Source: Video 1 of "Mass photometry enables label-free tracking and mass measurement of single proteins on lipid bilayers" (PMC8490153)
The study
The authors adapt mass photometry, a label-free method that images light scattered by single biomolecules and uses image contrast as a measure of mass, to proteins on supported lipid bilayers. The test protein is purified dynamin-1, a 100 kDa membrane-remodelling GTPase. There are no cells.

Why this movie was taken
It is a 15 s section of a basic recording of wild-type dynamin-1 (20 nM, no GTP mentioned) on a flat DOPC-DOPS (60-40) bilayer on glass. One panel, field about 10.8 by 2.9 µm. Each frame was divided by the median of the 201 frames around it to remove the static glass background. Grey level is contrast (bar from -0.020, black, to 0.010, white). Red dots are added by software where a signal was identified as a particle and quantified; candidates within 6 pixels of an edge are discarded. Effective rate 331 frames per second, shown at 25. Clock in seconds; scale bar 1 µm.

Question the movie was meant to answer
What can be seen of single unlabelled dynamin complexes on the bilayer, how do their signals compare, and how do they behave over time?

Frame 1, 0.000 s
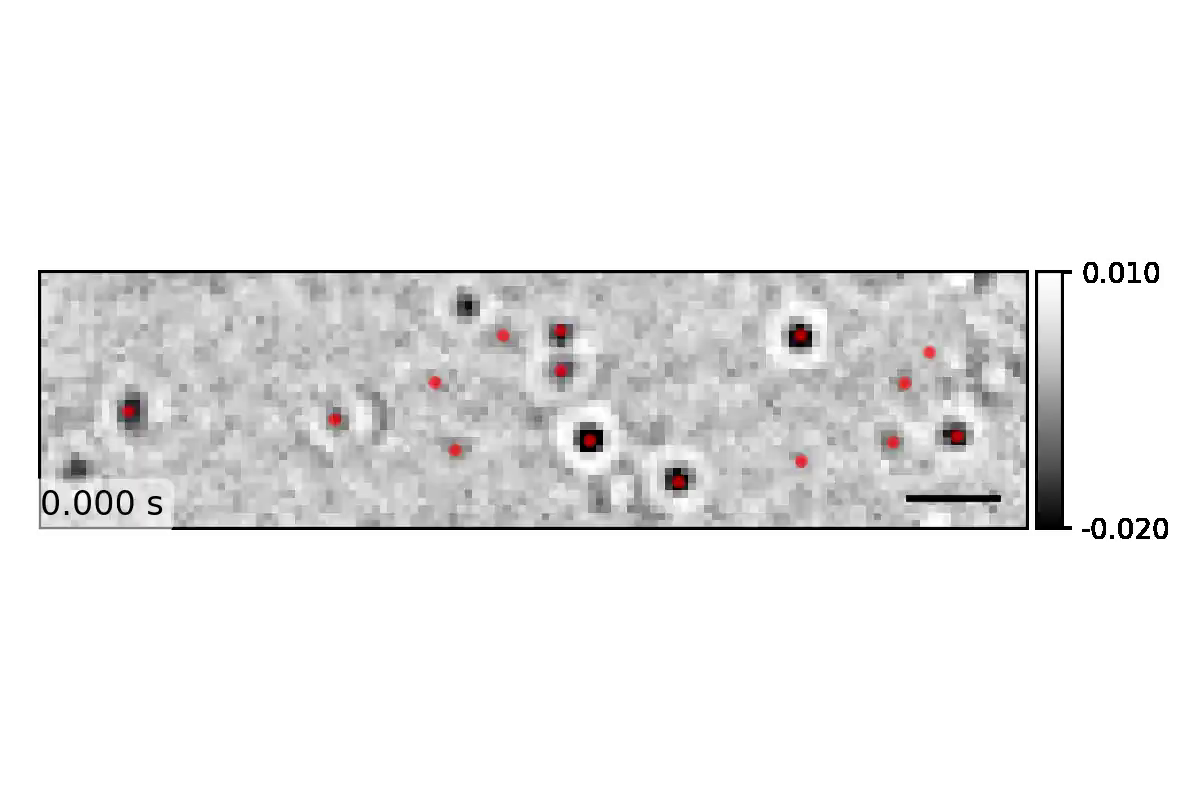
Purified dynamin-1 is sitting on a flat, fluid lipid sheet as separate complexes of clearly unequal size. In neurons this GTPase gathers at the necks of budding endocytic vesicles. Its PH domain binds anionic lipid, its stalks link dimers and tetramers into helices, and GTP hydrolysis drives constriction and fission. Here negatively charged DOPS probably holds the protein by electrostatics, and with no curved neck and no GTP mentioned, the experiment isolates binding, self-assembly and diffusion.

No label is needed, because scattered light scales with mass: a darker spot means more dynamin, so contrast can be read as oligomeric state. Software marks 15 particles. Four are near-black, at or close to the end of the scale, while several others barely rise above the background, so small and larger assemblies probably coexist. Two obvious unmarked spots lie near edges, where candidates are discarded. The pale rings are optical, not protein structure.

Dividing by a roughly 0.6 s running median also erases anything that stays still, so the visible complexes should be mobile or recently arrived. One frame cannot show which, nor distinguish a true oligomer from two complexes closer than the optics can resolve.

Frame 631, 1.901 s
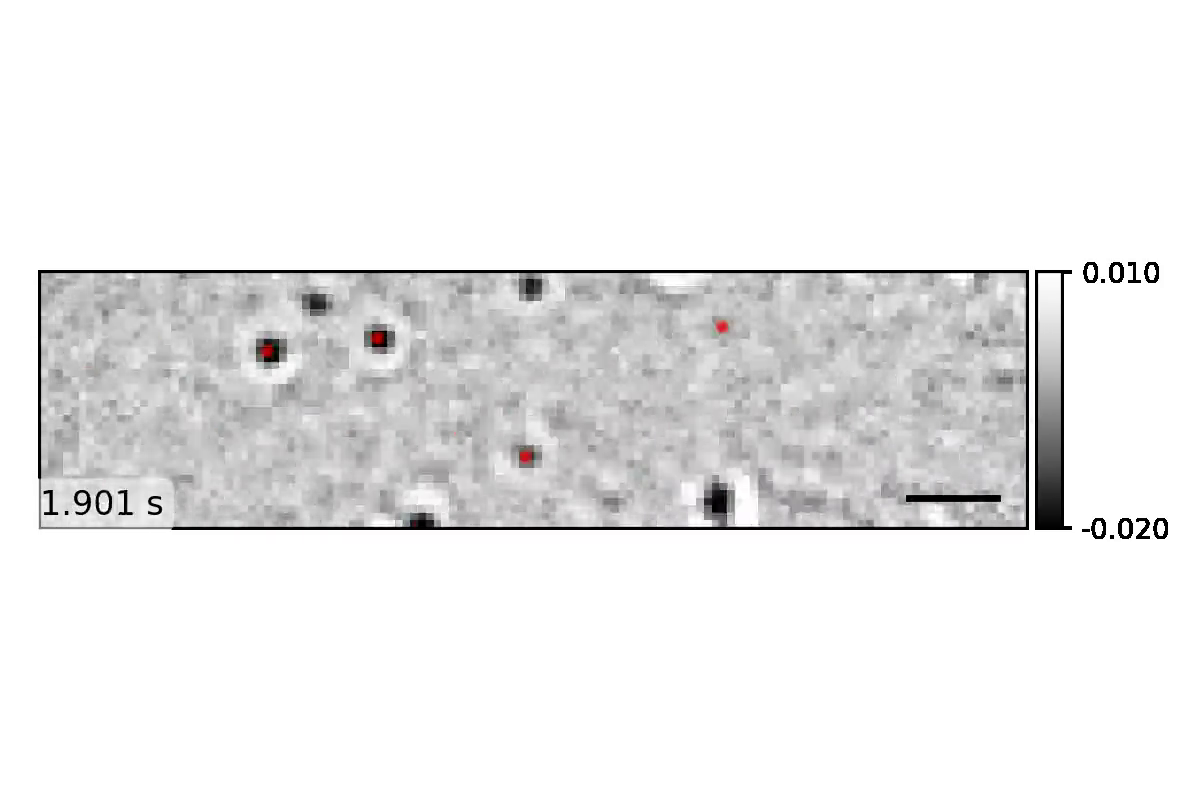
The dynamin complexes are redistributing quickly over the membrane, yet the heaviest-looking one stays bound long enough to be followed. From the start it links in steps of about 0.05 to 0.35 µm for roughly 0.5 s, near 0.4 µm²/s, and reaches the upper edge about 1.7 µm from where it began, so its loss is probably lateral exit rather than unbinding. After 1.9 s none of the original arrangement is recognisable. Complexes held only through lipid headgroups should diffuse laterally, and at 0.4 to 1 µm²/s one would travel about 1.7 to 2.8 µm in this time, so exchange with surrounding membrane is expected. Binding and unbinding could contribute, because weaker complexes cannot be linked securely.

One scatterer behaves differently. Near the lower centre a signal with a pale patch keeps recurring around one point. A running median leaves such an imprint only where something sits for much of the time, so this object is probably held, not diffusing.

Unequal signals persist: strong spots coexist with one barely above background, consistent with mixed oligomers. Marked particles fall from 15 to 4, but they swing between 2 and 15 in between and several obvious spots lie unmarked near edges, so this does not show net dissociation.

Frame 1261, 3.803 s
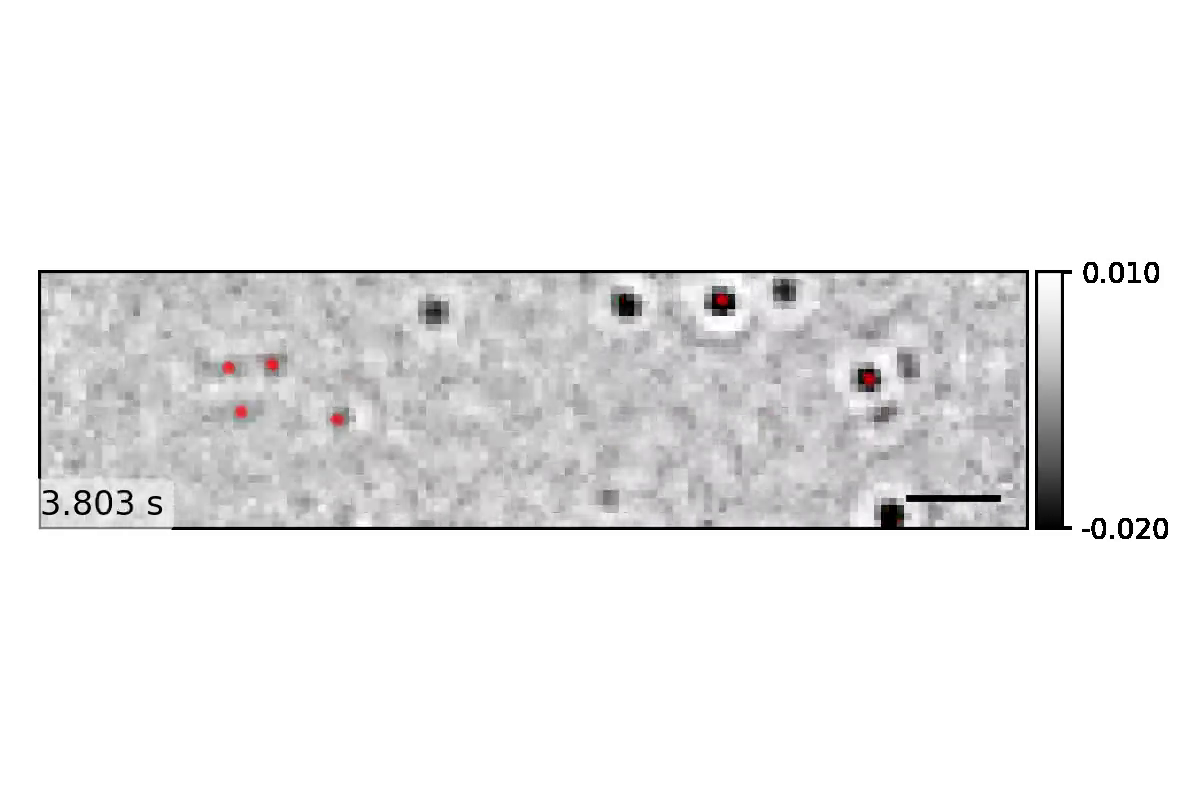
The heaviest-looking dynamin complex stays bound while the lighter population exchanges around it. It comes in from the upper edge at about 1.93 s and links to the near-black, ringed spot still close to that edge now, in steps of up to 0.4 µm. That gives roughly 0.35 µm²/s, slower than my earlier 1 µm²/s guess, and it ends only 0.8 µm from where it entered. Its apparent contrast stays near 0.03 throughout, with no sustained gain or loss, so the assembly itself seems stable over almost 2 s. More PH-domain contacts would increase both drag and residence time, though one complex cannot prove this.

Nothing suggests net binding, loss or growth. Marked particles go from 4 to 6, through swings up to 16, and strong, intermediate and barely visible signals still coexist.

The held scatterer near the lower centre keeps recurring with its pale imprint at the same point. The four faint marked signals grouped away from the heavy complex could be small oligomers, but they lie near the noise. The fainter spots beside another dark complex show proximity, not assembly.

Edge exclusion alone does not explain the unmarked spots, as I implied earlier: a marked complex lies as near the edge as unmarked ones, so the marks undercount bound protein.

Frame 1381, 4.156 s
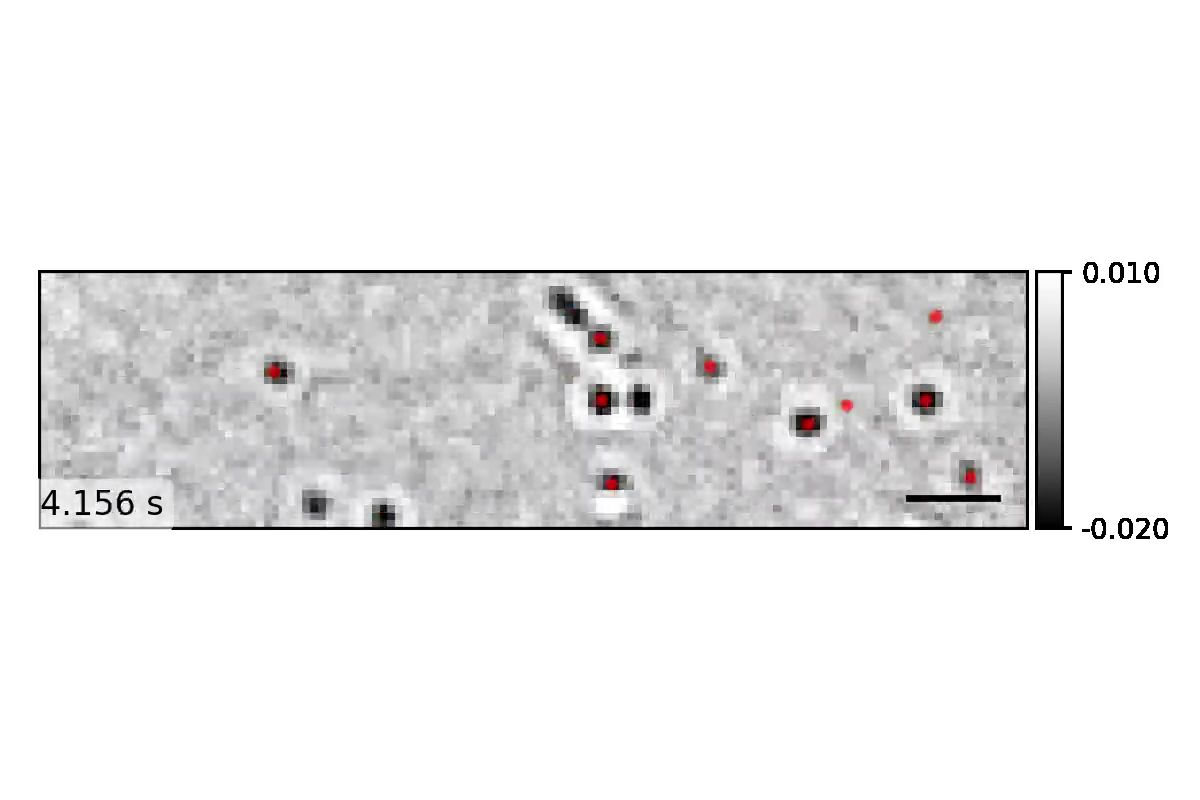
A heavily assembled dynamin complex is probably diffusing as one persistent particle while still bound to the lipid. A near-black spot can be linked through a chain of positions, moving 0.1 to 0.5 µm per look and ending about 1.6 µm away. Those steps suggest roughly 0.4 µm²/s, below my 1 µm²/s guess, though one track is weak evidence. Its last position is ambiguous, because two dark complexes now sit about 0.4 µm apart.

On the way, it came within roughly 0.5 µm of another dark complex, and they then seem to separate without merging. Proximity alone evidently need not lead to assembly; without curvature or GTP turnover, collisions may rarely be productive.

The diagonal dark streak, with a marked complex at its end, is most likely several neighbouring complexes blurred together. A filament newly built in about 50 ms at 20 nM seems unlikely. Marks rise from 6 to 10 within earlier fluctuations, so they show no net recruitment, and a dark mid-field complex goes unmarked, perhaps because its neighbour is too close.

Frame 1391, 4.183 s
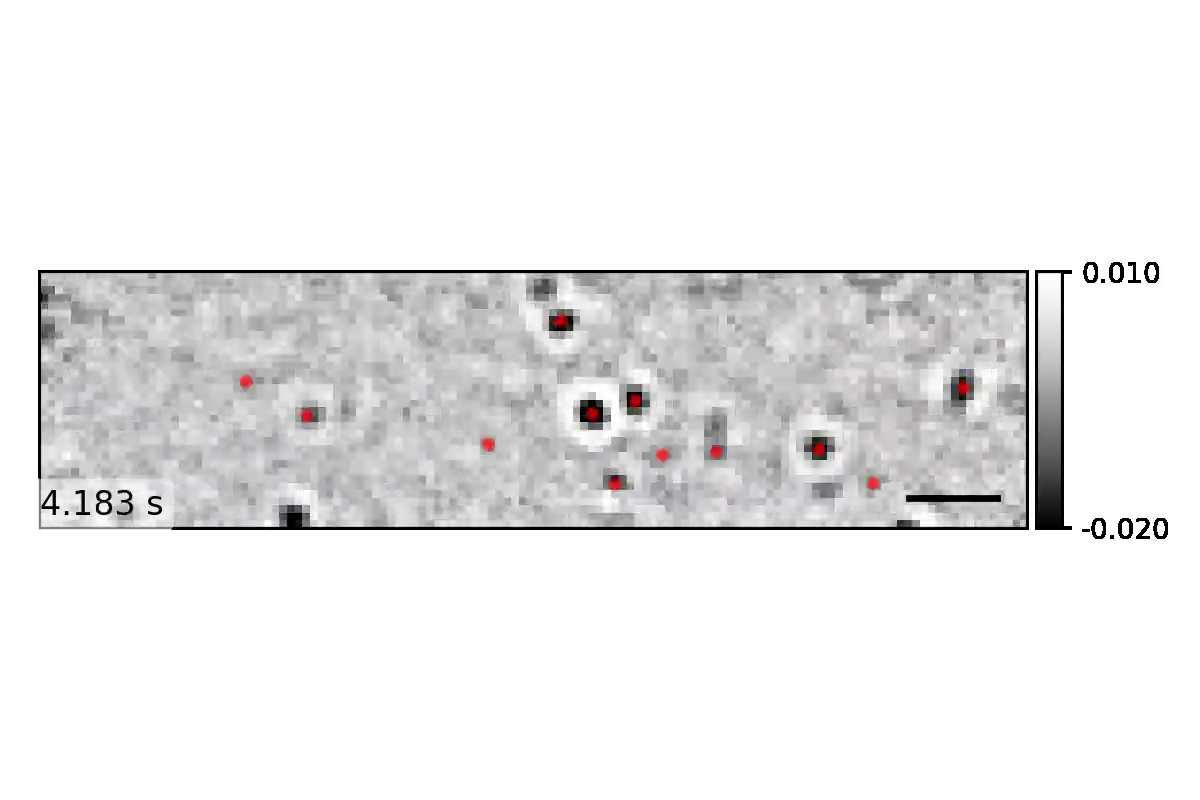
Several strongly scattering dynamin complexes appear to stay bound and drift laterally, with no sign of assembly or disassembly. In 27 ms, nearest-position links give shifts of about 0.07 to 0.4 µm for the four clearest dark spots, suggesting roughly 0.7 µm²/s on average, between my two earlier guesses. A weaker signal below the central pair barely moves, within about 0.03 µm. It sits at the lower-centre point where a signal and its pale imprint have recurred since the start, so a scatterer held there fits better than a free complex that happened to return. Weaker signal need not mean faster motion.

The central pair stays separate, about 0.5 µm apart, and both are now marked, so that extra mark reflects detection rather than binding. The diagonal streak has given way to two distinct spots of unequal contrast, supporting crowded neighbours over a filament.

Marks rise from 10 to 12, but several sit on signals near the noise. The faint elongated signal nearby may be two small oligomers overlapping, or one moving during the exposure.

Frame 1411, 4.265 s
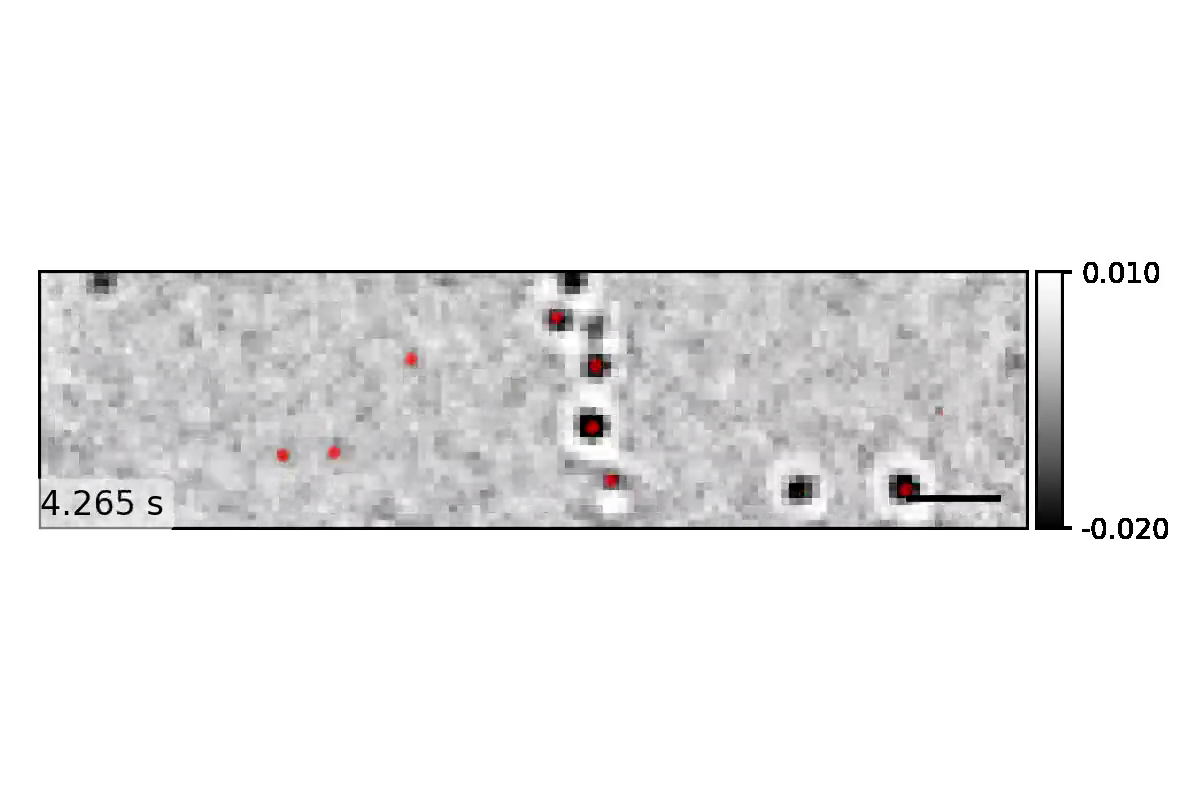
The dynamin complexes remain laterally mobile but not equally so, which suggests something restrains one of them. The weaker signal below the central pair stays within about 0.15 µm for 82 ms, where free diffusion at 0.5 µm²/s would typically carry it about 0.4 µm. The pale patch beside it is the median's imprint of lingering there, and the same place has shown this pattern since the start, so lasting tethering, perhaps at a bilayer defect, is likelier than a chance return. Two near-black complexes travel about 0.5 µm, and another has come in from the lower edge.

The central pair approaches to about 0.5 µm and then separates, another encounter without visible assembly. The column of distinct spots there is probably crowded neighbours, not a filament.

Two intermediate signals appeared between the central pair and the right-hand complexes, then vanished within about 30 ms, possibly brief binding, although fast diffusion is not excluded. The complex nearest the right edge has probably drifted out. Marks fall from 12 to 8, but one near-black complex goes unmarked, so this does not show dissociation.

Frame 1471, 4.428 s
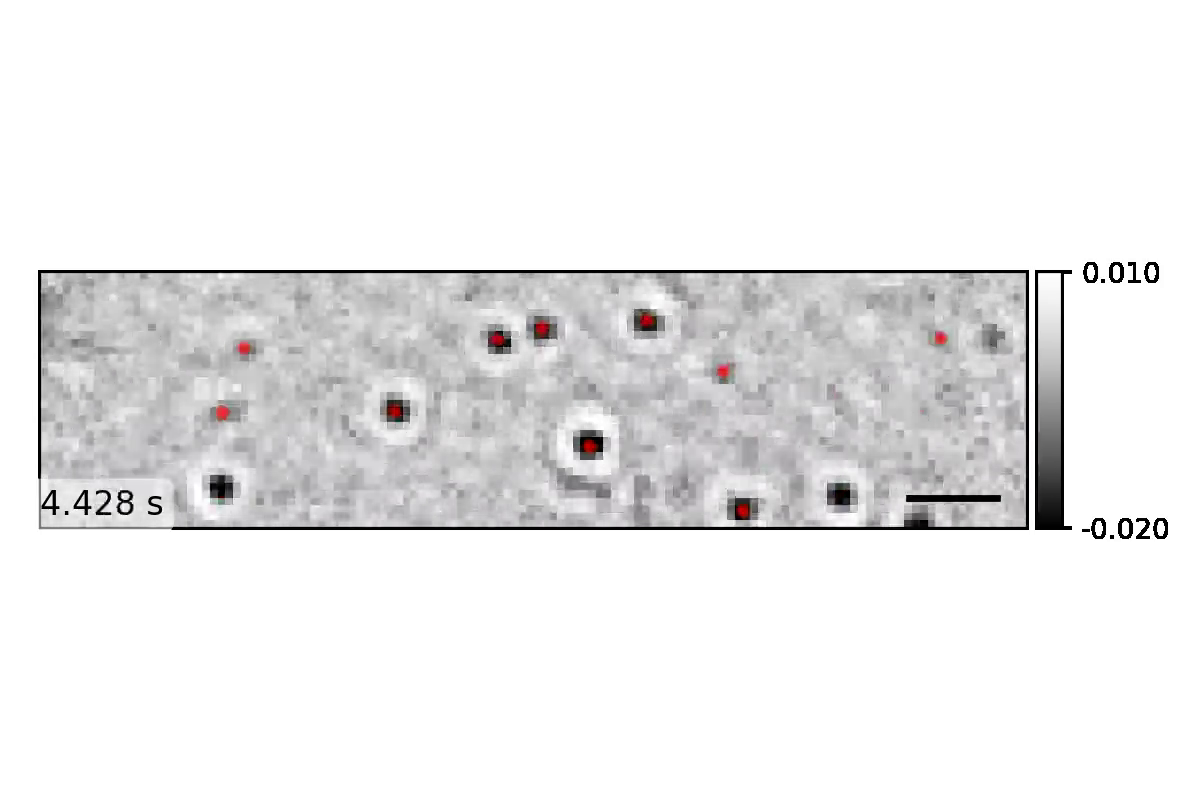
Dynamin complexes spread out of the central crowd, and arrivals from solution now look likelier. The largest central complex persists throughout, taking 0.1 to 0.4 µm steps, roughly 0.5 µm²/s, yet ending only about 0.2 µm from its start, as expected for a bound particle that wanders back or is mildly confined. It spends more than 50 ms within about 0.5 µm of another dark complex and they part again, so proximity still produces no demonstrable assembly.

The weaker scatterer below it has probably not left. At 4.346 s the large complex passes so close that their signals overlap, and afterwards the held signal is only partly visible beside it, but its pale imprint remains at the same point in most looks. The large neighbour hides it rather than absorbing it, since the neighbour moves off without any lasting gain in contrast.

Near-black complexes appear on both sides over 1 µm from any comparable spot 27 ms earlier, and one is gone at the next look. Diffusion at 0.5 µm²/s cannot explain that; brief binding or much faster mobility could, and my nearest-position links would miss fast movers. Marks go from 8 to 10 through a mid-interval peak, so net recruitment remains unproven.

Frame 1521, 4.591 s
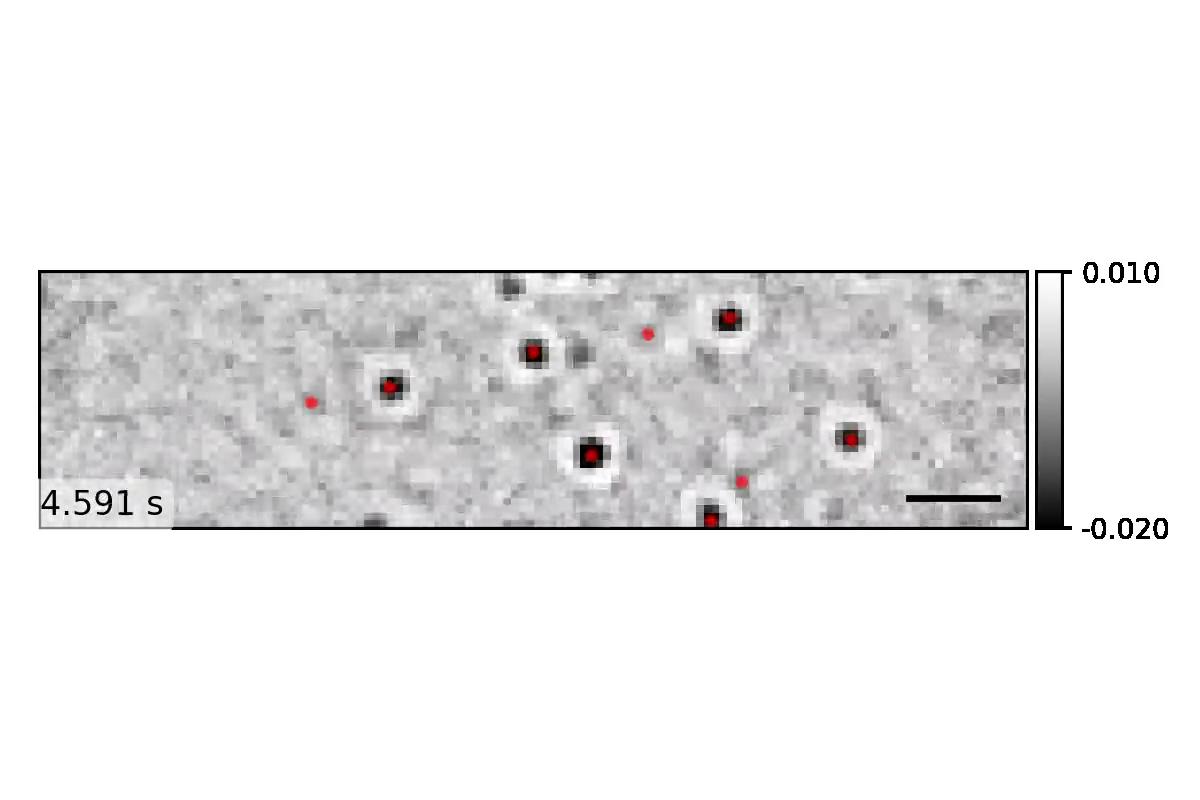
The largest dynamin complex stays bound and wanders more slowly than its neighbours. The central one can be linked throughout, stepping 0.1 to 0.25 µm per look, roughly 0.3 µm²/s, and ending about 0.1 µm from its start. Two dark complexes to its right give nearer 0.8 to 1 µm²/s. Its core is saturated, but its unsaturated flanks and ring imply a contrast near 0.03, at least one and a half times that of most neighbours, so it probably does contain more dynamin. More PH-domain contacts could then add drag, although mild confinement is possible.

Up and to the left of it, two complexes stay about 0.45 to 0.65 µm apart for over 0.1 s before their link becomes uncertain. That gap far exceeds the size expected of small oligomers, so chance or shared confinement is likelier than a bond. Of the weaker spots beside the central complex, those below it belong to the held lower-centre scatterer, whose pale imprint is still there; others vanish within a look or two.

The left-hand dark complex is absent near its position at 4.563 s, yet one lies there 27 ms later, so similar positions need not mean the same particle. Replacement or fast movement fits better than disassembly and reassembly. Marks go from 10 to 9 through a peak of about 13, showing no net loss.

